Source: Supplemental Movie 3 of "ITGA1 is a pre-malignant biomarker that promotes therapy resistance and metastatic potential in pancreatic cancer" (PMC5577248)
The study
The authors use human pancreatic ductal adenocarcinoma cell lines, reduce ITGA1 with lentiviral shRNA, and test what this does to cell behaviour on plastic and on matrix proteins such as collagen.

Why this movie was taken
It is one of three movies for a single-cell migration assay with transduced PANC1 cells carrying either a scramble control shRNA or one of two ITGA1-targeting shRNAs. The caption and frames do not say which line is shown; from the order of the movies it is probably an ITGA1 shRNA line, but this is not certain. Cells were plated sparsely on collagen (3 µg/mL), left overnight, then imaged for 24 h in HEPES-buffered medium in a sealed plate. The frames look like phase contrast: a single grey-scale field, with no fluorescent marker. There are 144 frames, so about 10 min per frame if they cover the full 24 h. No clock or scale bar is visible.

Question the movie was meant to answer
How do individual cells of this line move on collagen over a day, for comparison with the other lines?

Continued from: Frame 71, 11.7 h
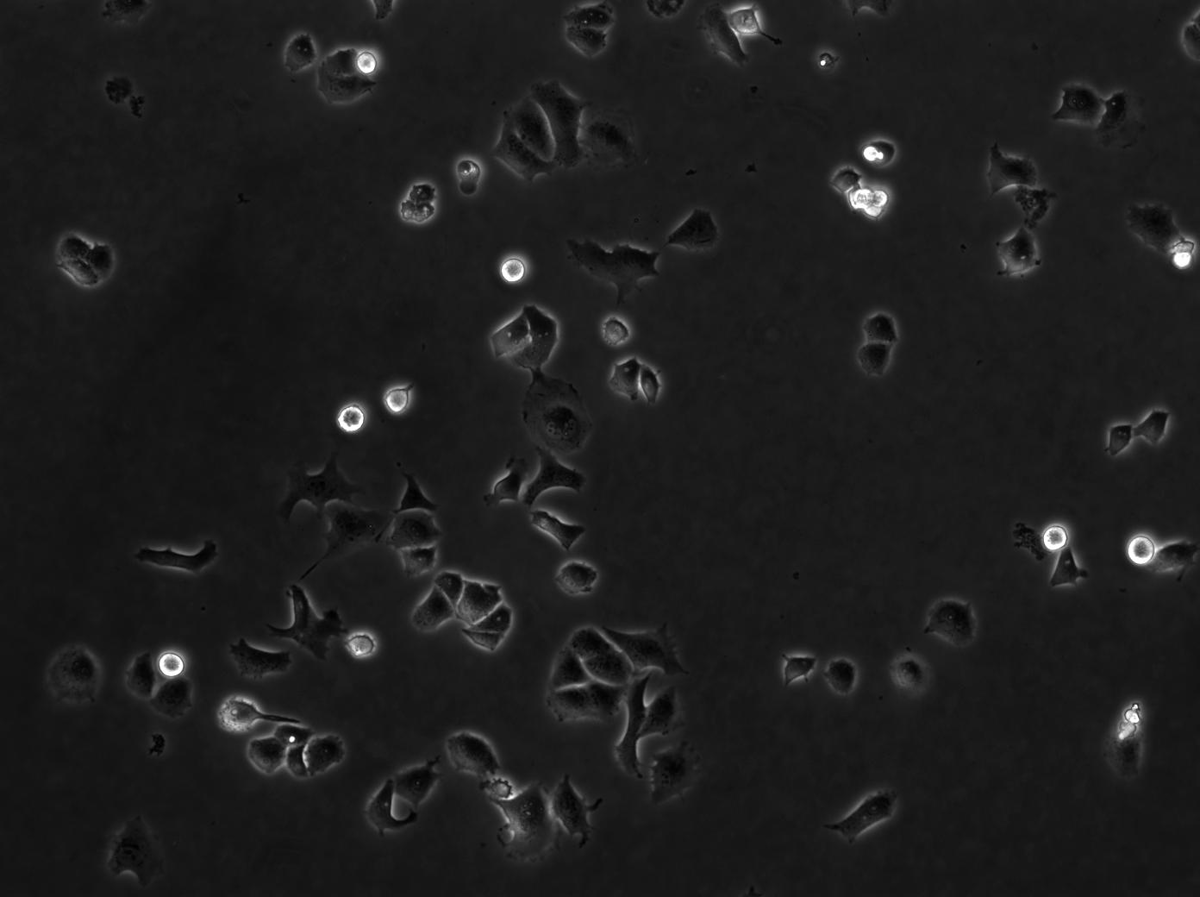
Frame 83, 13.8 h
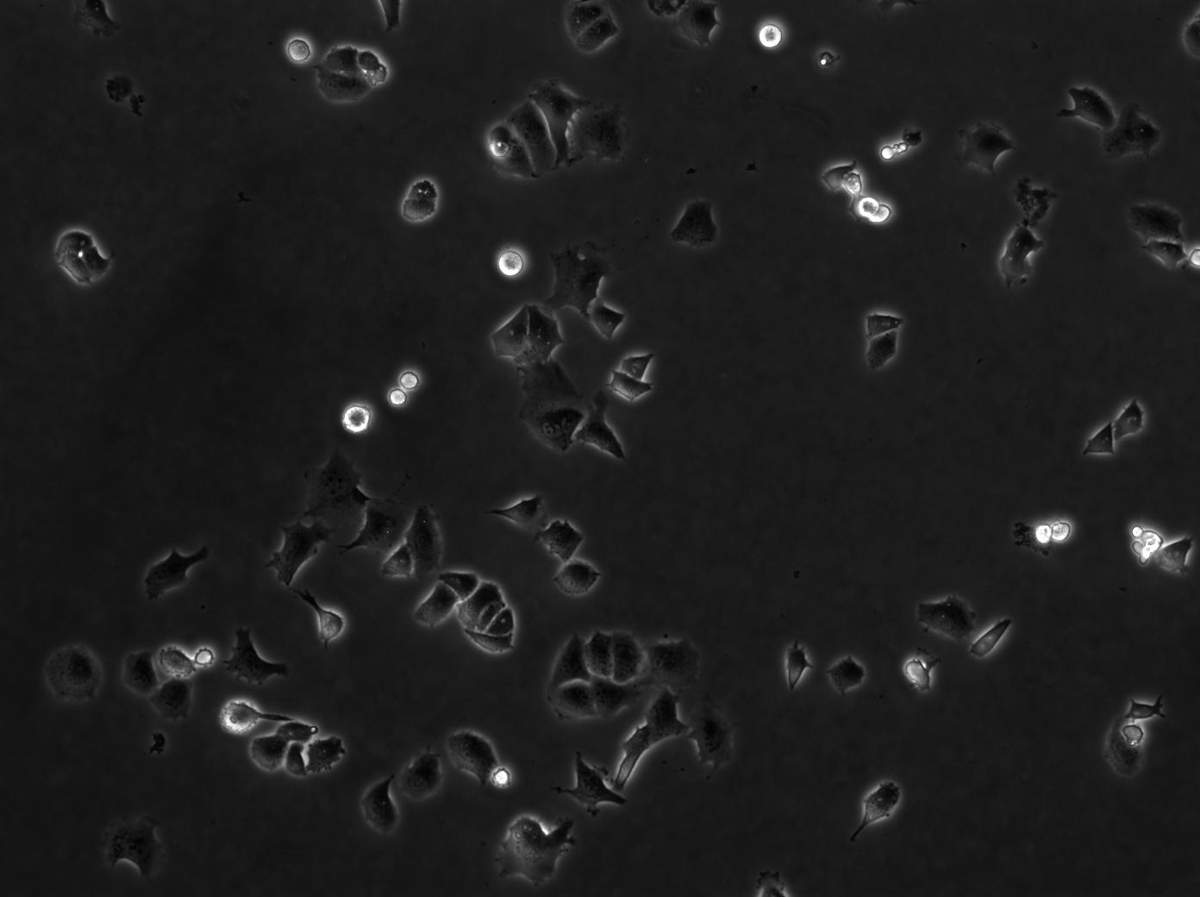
Several long-rounded cells now reach cytokinesis while others crawl. The two balls at the right, round since 10.2 and 10.4 h, break into joined bodies only at 13.6 to 13.8 h. This strengthens the mitosis reading but implies more than three hours of rounding; one may have three products, so abnormal division is possible. At the left, the neighbour of the ball-shaped former spindle rounds by about 12.0 h and cleaves by 13.0 h, roughly an hour, whereas the former spindle stays an undivided ball. The dim, blistered body lodges on the edge of the upper cluster and does not respread.

The star reaches the triangle by 12.8 h through a thin extension that thickens into an arm. From 13.2 h the triangle collapses into the star, leaving a beaded strand on its old anchorage and only a small wedge by 13.8 h. No second cell emerges, so the star probably recovered its own stranded horn. A branched cell below retracts a long arm and crawls to them, while a small bright cell elongates behind it. Beside the large central cell, a spindle stretches until 13.1 h, then recoils by 13.4 h, probably as rear adhesions fail under myosin tension. At the right, a small triangular cell leaves its round neighbour and reaches a flat one.

At lower right, a spiky spread cell emerges from the bright pieces, so I would now doubt death there.

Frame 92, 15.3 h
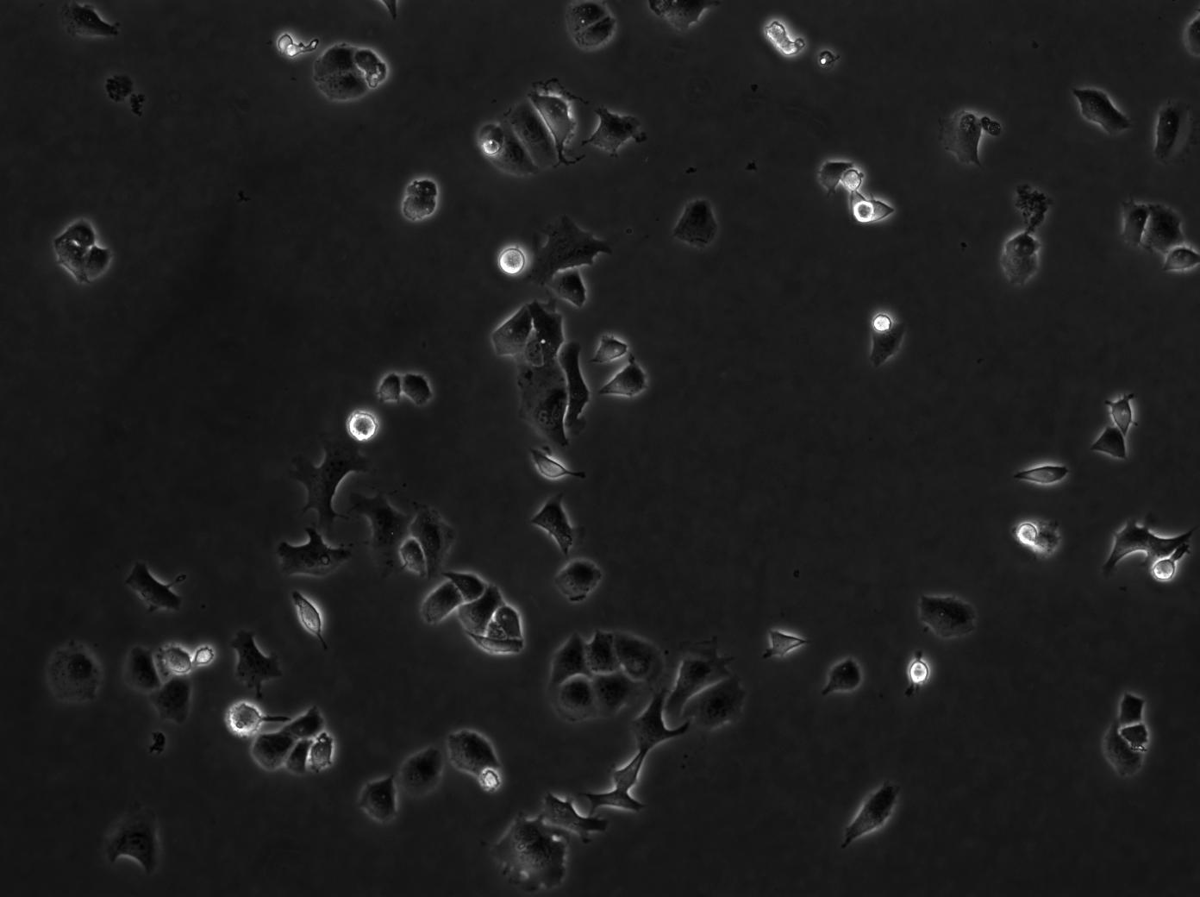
Division products now re-spread at very different rates, and one division fails. The left-hand doublet flattens into two adjoining daughters by 14.4 h, confirming cytokinesis, while its neighbouring ball stays round. At the top, a ball stretches into two blebbing bodies at 14.8 to 14.9 h, but these are drawn back into one elongated body by 15.3 h, so its cleavage furrow probably regressed. At upper right, one body of a bright doublet spreads into a triangle by 14.1 h while its partner is still round at 15.3 h. Of the two late-dividing groups at the right, one opens into spread, long-armed cells by 15.1 h, but the other stays mostly bright. Adhesion rebuilding thus varies even between probable sisters.

New rounding continues: the upper cell of an isolated pair balls up by 15.1 h, perhaps for mitosis.

The clearest crawler is a spindle at lower right. It narrows until 14.4 h, shortens by 14.8 h as its rear probably releases, then passes the bright group and re-elongates. Near the centre, a triangular cell stretches to touch a pair by 14.3 h and later withdraws, so this contact too is temporary.

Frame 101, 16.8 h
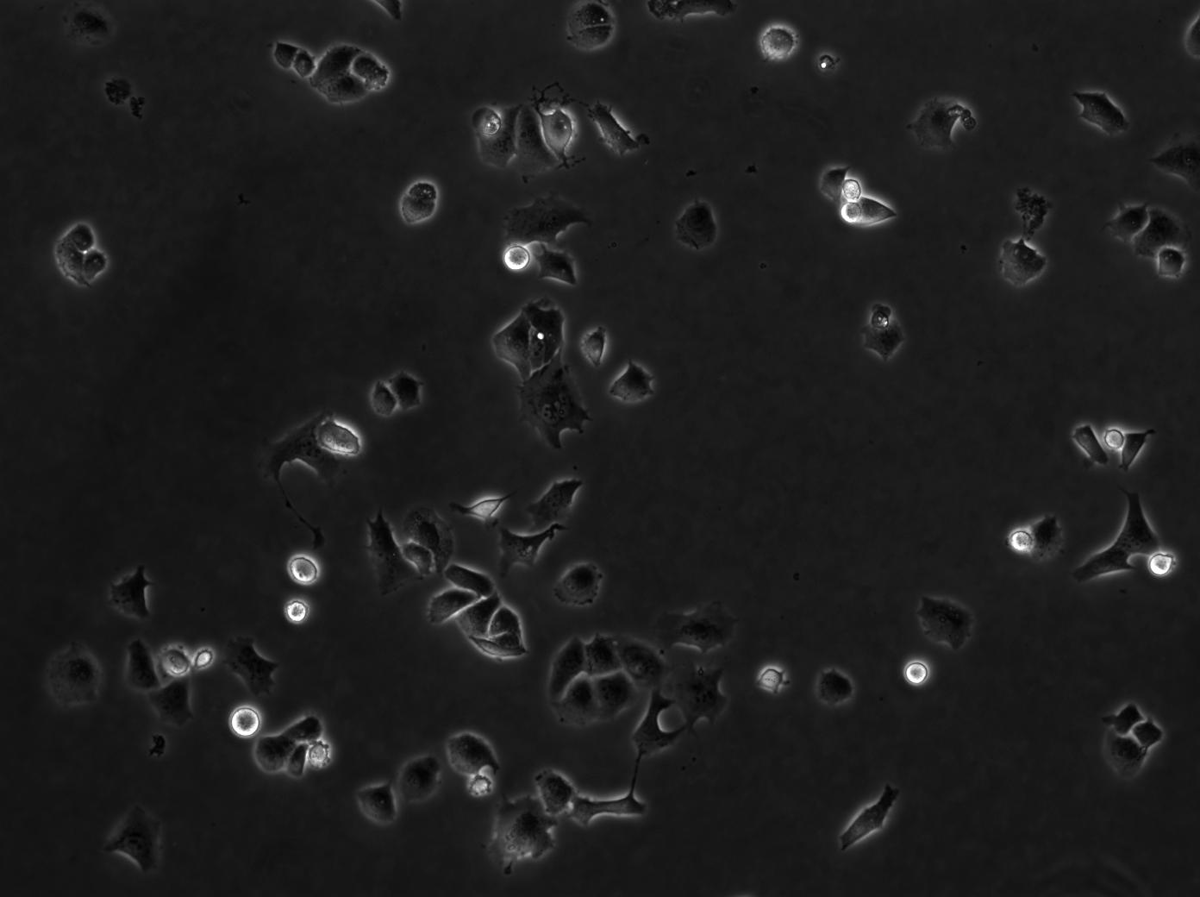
Crawling and rounding remain alternative states of the same cells here. The spindle beside the large central cell makes the clearest run: it slides along its neighbour, pulls clear by 16.3 h on a thin tail, and is free and elongated by 16.8 h, so its last rear attachments probably failed under myosin tension.

At left, two crawlers lose their spread form. The narrow spindle shortens by 15.4 h and is a ball by 15.8 h, while a many-cornered cell nearby draws in more slowly and rounds by 16.8 h; both could be entering mitosis. The ball above, the former static spindle, does the reverse: after more than six hours round it flattens from 16.1 h with no visible cleavage, against or over the star-shaped cell, which is stretching a thin tail. Exit from a stalled mitosis would fit, as would simple re-adhesion.

The isolated pair's upper cell was not dividing: between 15.4 and 15.6 h it abruptly pales and shrinks to a small granular body beside a smooth dark blister, and it does not respread, so it has probably died while its partner stays spread. Elsewhere, a bright group at the top opens into two small adjoining cells, while a long-armed cell at the right spreads into three broad arms.

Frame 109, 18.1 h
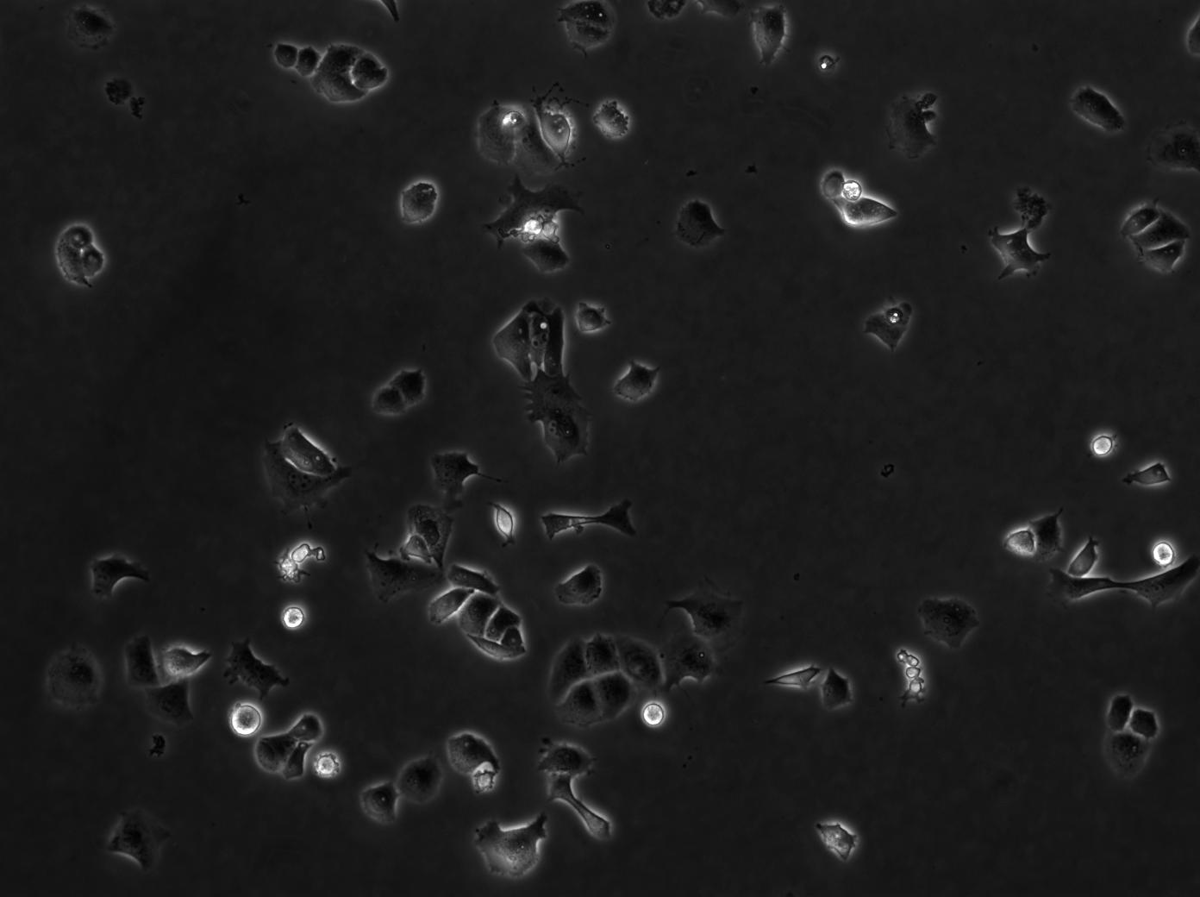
Crawling cells meet and then part here, which suggests that contact redirects protrusion. Near the centre, two crawlers touch by 17.0 h and separate by 17.5 h. One heads away with a broad front, then a narrowing tail, while the other stretches into a two-ended spindle. This resembles contact inhibition of locomotion, though chance turning is possible. At the right, one cell of a trio contracts, travels quickly as a compact body by 17.6 h, then re-elongates beside the long-armed cell, which has lost its third arm and pulled out bipolar.

Tension resolves differently elsewhere. The large cell at left loses its tail thread by about 17.5 h, briefly leaving the tip behind, so the strand probably broke before its adhesion did. The strand-linked cell below the central cluster lets go and rounds by 18.0 h.

Three balls abruptly become several bright bodies, one by 17.3 h and two by 18.0 h. Abnormal cytokinesis, blebbing or death all fit. The one beside the star-shaped cell near the top had been round since about 4.7 h, some 13 hours, far too long for an ordinary mitosis. The ball at the top, whose two halves had fused back together, flattens as a single large cell that may now hold two nuclei.

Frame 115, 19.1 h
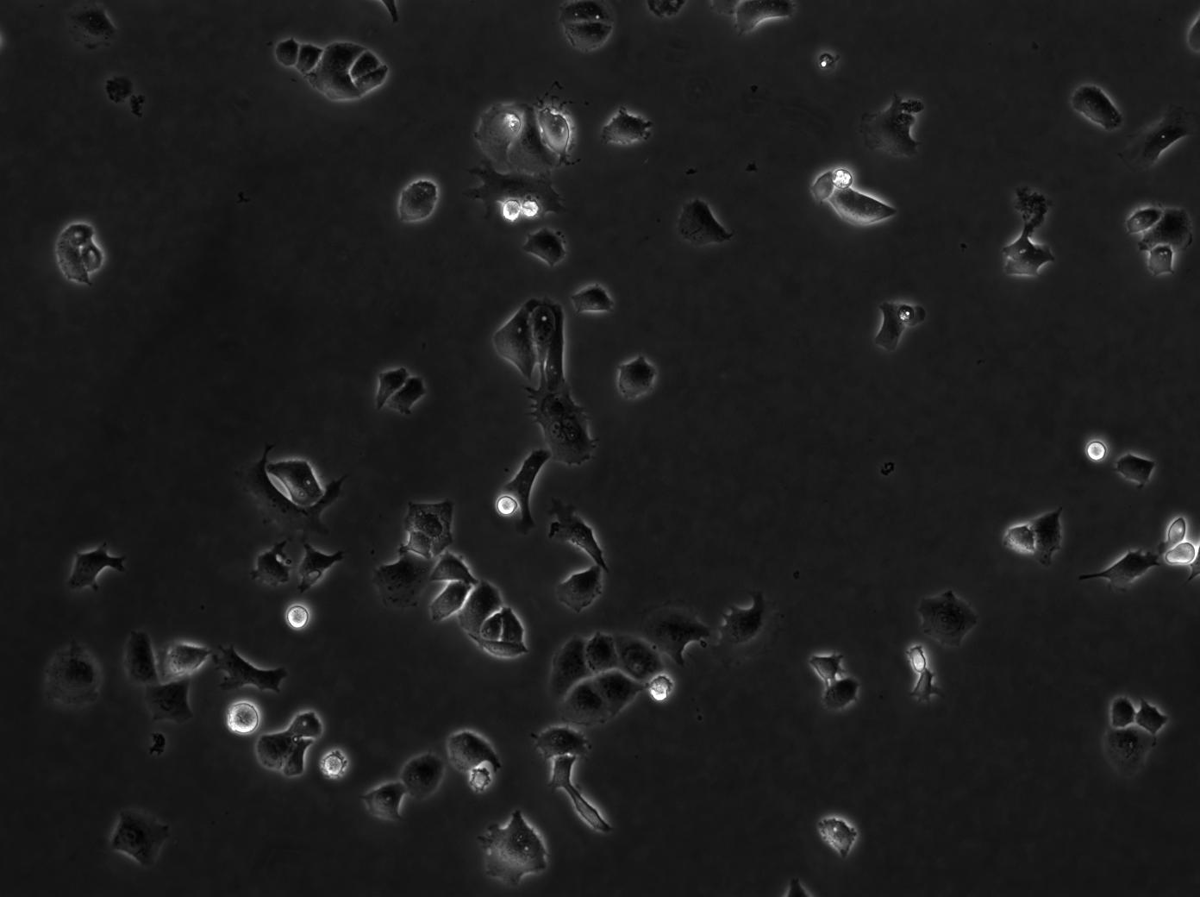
Cell division explains at least two of the bright, fragmented-looking groups that I left open in the last note: they resolve into living, spreading cells, so death now looks unlikely there. The left-hand group blebs until 18.5 h, then opens into two flat, many-pointed cells by 18.8 to 19.1 h; the lower-right one becomes two joined, elongating cells. The many bodies were probably cortical blebs around cytokinesis. Beneath the star-shaped cell near the top, the bright mass resolves by 18.6 h into two balls that stay paired and unspread.

Contact does not simply repel these crawlers. The one that left the central encounter draws in its tail, turns, and by 19.0 h lies against a small spindle that balled up by 18.5 h, perhaps for mitosis. Its former partner, the two-ended spindle, lets go of one end by 18.6 h, apparently leaving a scrap behind, then re-extends and touches another cell by 19.1 h. This weakens my contact-inhibition reading.

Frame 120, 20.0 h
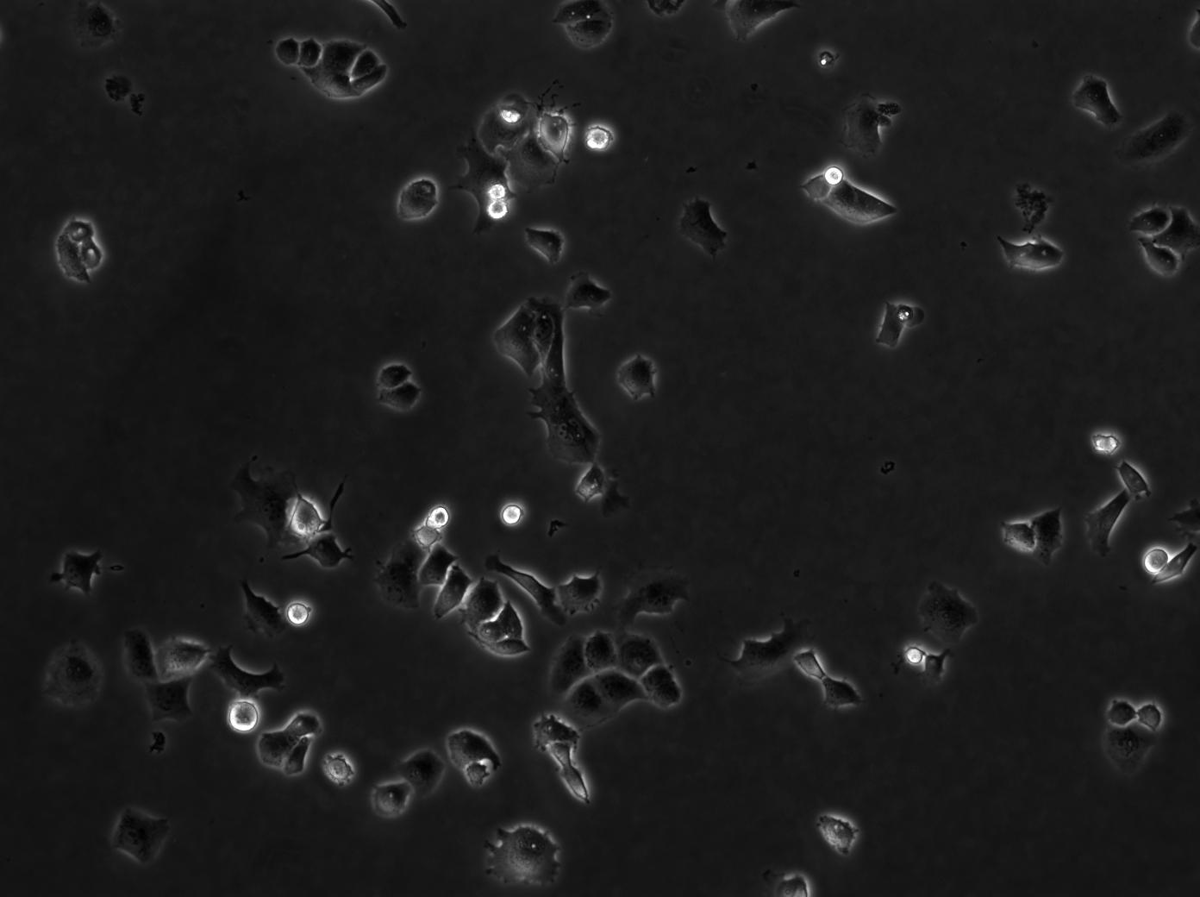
Crawling cells again meet and part, but each partner then makes a new contact, so contact does not reliably repel them here. The two central crawlers come together beside the undivided ball by 19.5 h and separate by 19.6 h. One pulls up to the large cell above and contracts by 20.0 h, keeping a thin flat margin on one side; the other stretches into a spindle against the spread cell below. The scrap lost at 18.6 h stays where it was dropped. The crawlers' close meeting makes it uncertain which is which.

In the left central cluster, a flat cell collapses into a blebbing mass between 19.3 and 19.5 h, then becomes a smaller bright body. This abrupt actomyosin contraction could be death or violent mitotic rounding. Conversely, the blebby round cell beside the lower cluster flattens into it by 19.5 h, probably rebuilding adhesions.

Near the top, a cell gradually rounds while drifting to its large neighbour and is a ball by 20.0 h, perhaps for mitosis. The star-shaped cell at the bottom becomes a broad disc, losing its pointed polarity without losing adhesion.

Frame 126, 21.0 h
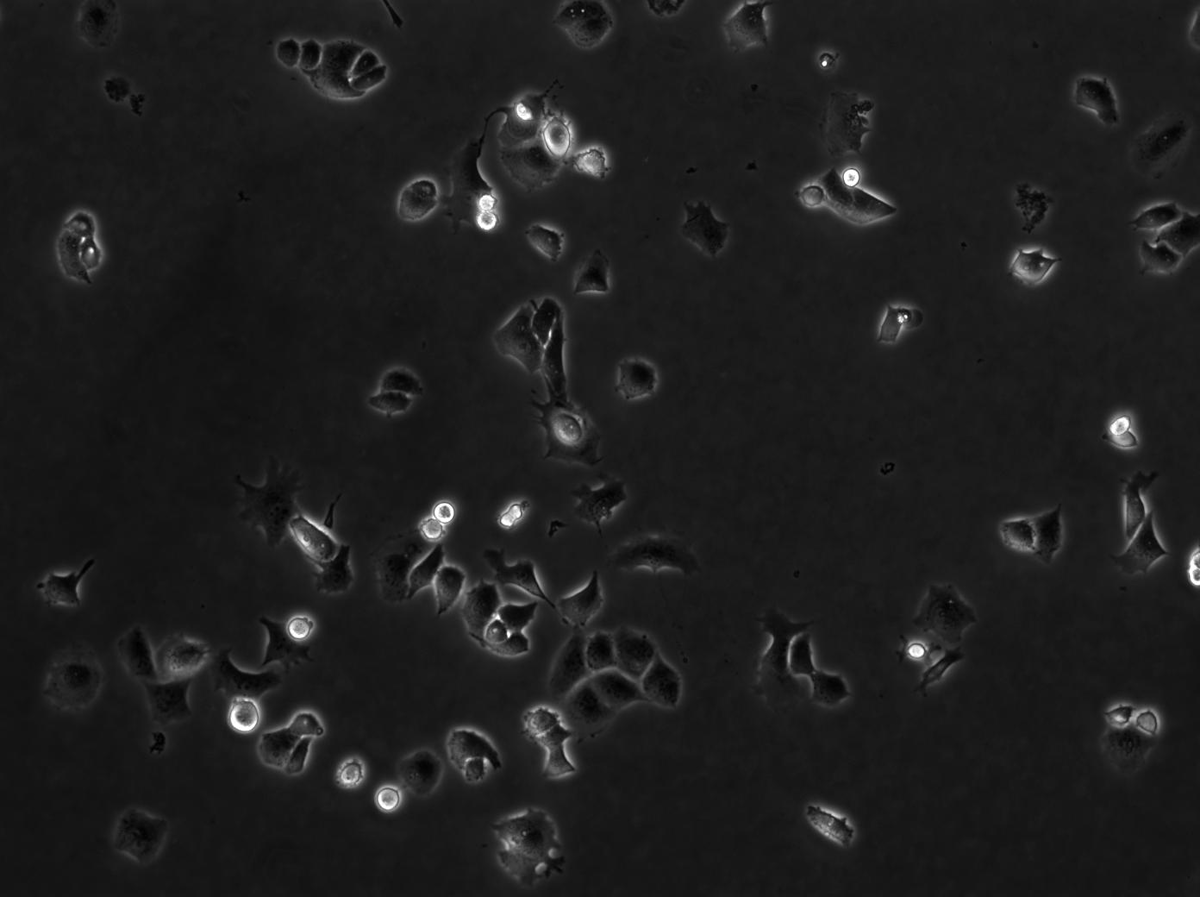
Long rounding again ends in apparent cleavage here, while crawlers go on gripping and letting go of their neighbours. The central undivided ball pinches into two joined bodies between 20.8 and 21.0 h, supporting slow mitosis over death. The large spread cell above draws into a bright dome over about the same time, leaving a thin spiky margin, probably as it dismantles adhesions for mitosis; a cell near the bottom balls up by 20.8 h.

The ball beside the upper cluster, probably the one I called perhaps mitotic, flattens by 20.5 h without visible cleavage, so that reading now looks wrong.

The crawler under the large central cell detaches by 20.1 h, stretches to the cells below by 20.5 h, then recoils into a star by 21.0 h. At the right, a bright group extends ruffled margins, touches a small cell at 20.3 h and quickly contracts; the small cell rounds, then respreads against its partner. Actomyosin tension probably outlasts these weak contacts.

